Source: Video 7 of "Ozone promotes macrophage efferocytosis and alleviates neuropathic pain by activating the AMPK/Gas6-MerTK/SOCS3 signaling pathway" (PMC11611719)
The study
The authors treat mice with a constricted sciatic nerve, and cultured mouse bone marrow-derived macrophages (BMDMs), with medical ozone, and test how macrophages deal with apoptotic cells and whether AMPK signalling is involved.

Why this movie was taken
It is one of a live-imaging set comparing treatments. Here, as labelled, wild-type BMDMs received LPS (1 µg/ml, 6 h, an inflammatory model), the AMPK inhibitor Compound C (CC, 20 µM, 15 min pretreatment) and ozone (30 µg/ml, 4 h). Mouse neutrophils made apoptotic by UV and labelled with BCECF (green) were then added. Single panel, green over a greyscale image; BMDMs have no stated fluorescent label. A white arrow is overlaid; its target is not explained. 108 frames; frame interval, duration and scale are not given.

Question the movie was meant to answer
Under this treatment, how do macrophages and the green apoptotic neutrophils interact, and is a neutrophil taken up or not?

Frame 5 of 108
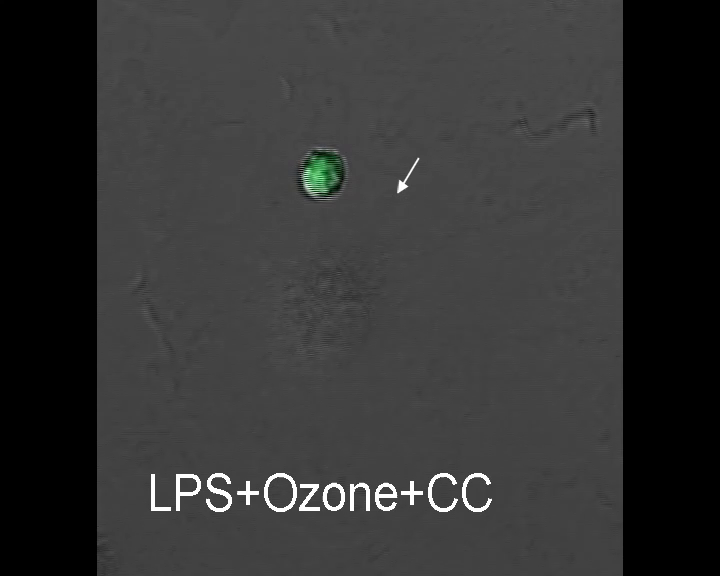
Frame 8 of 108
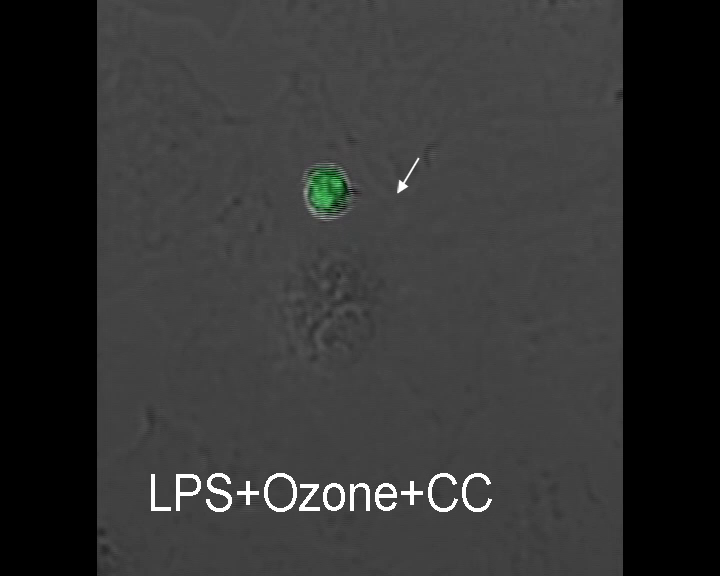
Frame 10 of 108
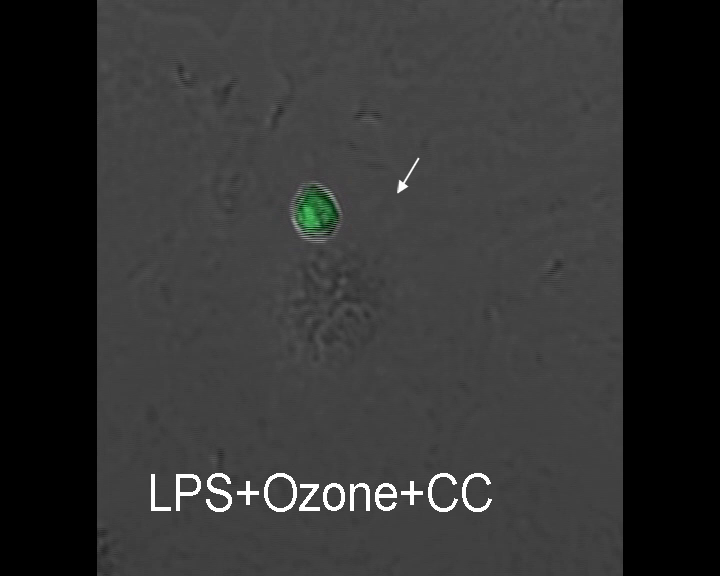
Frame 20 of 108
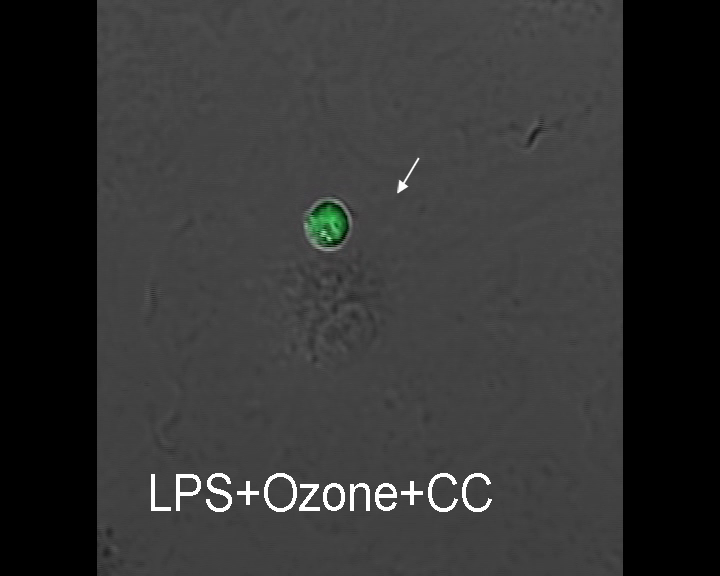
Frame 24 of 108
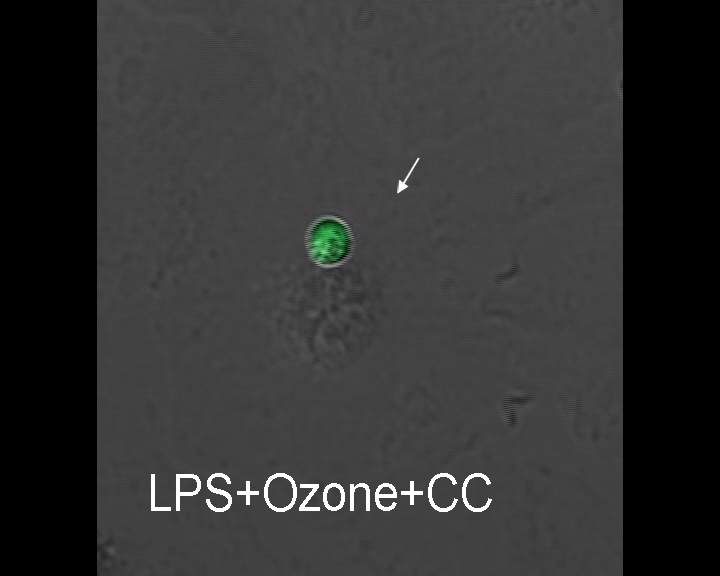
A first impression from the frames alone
Ruffles keep returning to one distant site, suggesting a stable protrusion hotspot. The frames show short-lived ruffles at nearly the same place beyond the arrow at about frames 4-5, 20, 27, 31, 57, 65, 74, 80, 92 and 104. Each is brief, but the site lasts almost the whole movie. The notes treat ruffling as scattered, apart from its absence at the corpse. In other cells, repeated ruffling at one place marks a polarised leading region with sustained local Rac/PI3K activity. I infer that the macrophage, or a neighbour, is committed to a front that the corpse does not redirect, so protrusive machinery may be captured elsewhere rather than lost. Other sites on the near flank and below the granular centre also ruffle, so the bias must be measured.

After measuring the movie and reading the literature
Ruffles recur along one fixed distant line
In one movie, short-lived membrane folds flicker again and again along one almost fixed line far from the dead neutrophil, but they also flicker round the rest of the apparent macrophage rim, the line was active before the dead cell docked, and nobody can tell from this movie whose edge it is, so a front committed elsewhere is not shown.

Two tests the claim needs are missing. No label shows which cell owns the distant line, and no reporter shows Rac or PI3K activity. Recurrence was mapped in only two other movies; I correct my earlier statement of five.

A spread macrophage constantly lifts small folds of membrane at its thin rim. The first reader saw such folds returning far from the parked neutrophil and inferred a committed front that the corpse cannot redirect.

The recurrence is real in this one movie. The strip beyond the arrow holds 50 of 192 peripheral events, against 13.9 expected by area, in 15 bouts over frames 3 to 105. After linking, 20 of 90 bouts lie on the line, and the densest box beats all 1000 uniform draws. The folds are curved and live one to three frames, unlike the drifting corpse, which makes a moving track. Focus sharpens with time, so it is not the cause.

It is a line about 160 pixels long, not a spot, and it is not alone: 59 of 90 bouts trace a ring about 190 pixels from the granular centre, while the sheet inside is almost silent. This looks like a ruffling rim. Of the site bouts, 14 of 20 lie beyond that ring. The line may be an extended lamella or a neighbour's border.

Some measurements favour the reader. The site has the highest ruffle density in five of six time bins, and ring bouts fall from 41 to 18 between halves while the line holds 10 and 10. The contrast is weak (P=0.18). Inside the ring no direction is favoured (P=0.44), but that test leaves out most of the site, so it cannot exclude an extended polarised lamella. The line barely advances, about 6 pixels upward per 100 frames (P=0.07), although events shift leftward along it (P=0.02).

The corpse has no visible hand. The line is active before the neutrophil reaches the granular centre at about frames 24 to 29, and its bouts per quarter are 6, 4, 7 and 3. That speaks against protrusion being captured as a result of the encounter.

Neither mapped movie, 6 or 8, shows such a line at the same threshold; the CC-alone cell ruffles along its upper and right margins at a lower one. The paper's passages, Figure 3 and supplement text say nothing of ruffles. Persistent ruffling at one part of a cell is described in PMC10297213, and LPS-linked hotspots in PMC11507850. What remains is one unlabelled example of a known behaviour.

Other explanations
(1) Polarised, persistently ruffling side of this macrophage, about 20%. For: area-null excess; highest pixel density in 5 of 6 bins; ring bouts fall 41 to 18 between halves while the site holds 10 and 10. Against: that contrast gives P=0.18; no directional excess inside the ring (P=0.44, a test that omits 14 of 20 site bouts); little advance (6 px per 100 frames, P=0.07). An extended lamella is not excluded.
(2) Protrusive machinery captured away from the corpse, about 3%. Against: site bouts 6, 4, 7, 3 per quarter, present before docking with no rise after; 19 ring bouts still occur in frames 28-54. No untouched cell was mapped as control.
(3) Edge of a neighbour or overlap: inside the best explanation, not separable. Against a contact line: a review says ruffles stop on contact with other cells.
(4) Floating debris, about 4%. A real drifting corpse makes a moving track, unlike folds returning to a fixed line.
(5) Compression or focus artefact, about 3%.

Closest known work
Nearest: PMC10297213 (passages opened): Rac1/Cdc42 model with FRET data in MDA-MB-231 cells; transient edge patches, and 'polarized ruffling' where only one or several parts of a cell ruffle persistently. Same class; differs in cell type, reporter, no corpse. Left as new: only an unlabelled example in one LPS+ozone+CC macrophage field, owner unknown. 
PMC11507850 (passages opened): review; linear ruffles at the periphery cycle persistently, each within about 1 min; LPS-induced tent-pole 'hotspots' in RAW264.7. Differs: no parked corpse. 
PMC9866147 (passages opened): macrophages ruffle locally where rim microtubules are lost. 
PMC4342038 (passages opened): macrophage ruffles at a leading edge with Src/PI3K/Rac-dependent migration. 
PMC8355319 (passages opened): ruffle collisions in macropinosome formation; no recurrence passage found. 
PMC4447456 (abstract opening only): AICAR and efferocytosis independent of AMPK.

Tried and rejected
A uniform-angle scan gave a strong hotspot (28 bouts in 30 deg, null 95% = 18), but that null ignores that this corner has more visible area. The ring-only scan shows none, though it omits most of the site. Rejected: a fast-moving front, defocus as cause of the ring's later quiet, drifting debris. A shift from ring to site is not significant. Recurrence maps for Videos 1, 2 and 5 were attempted but not returned.

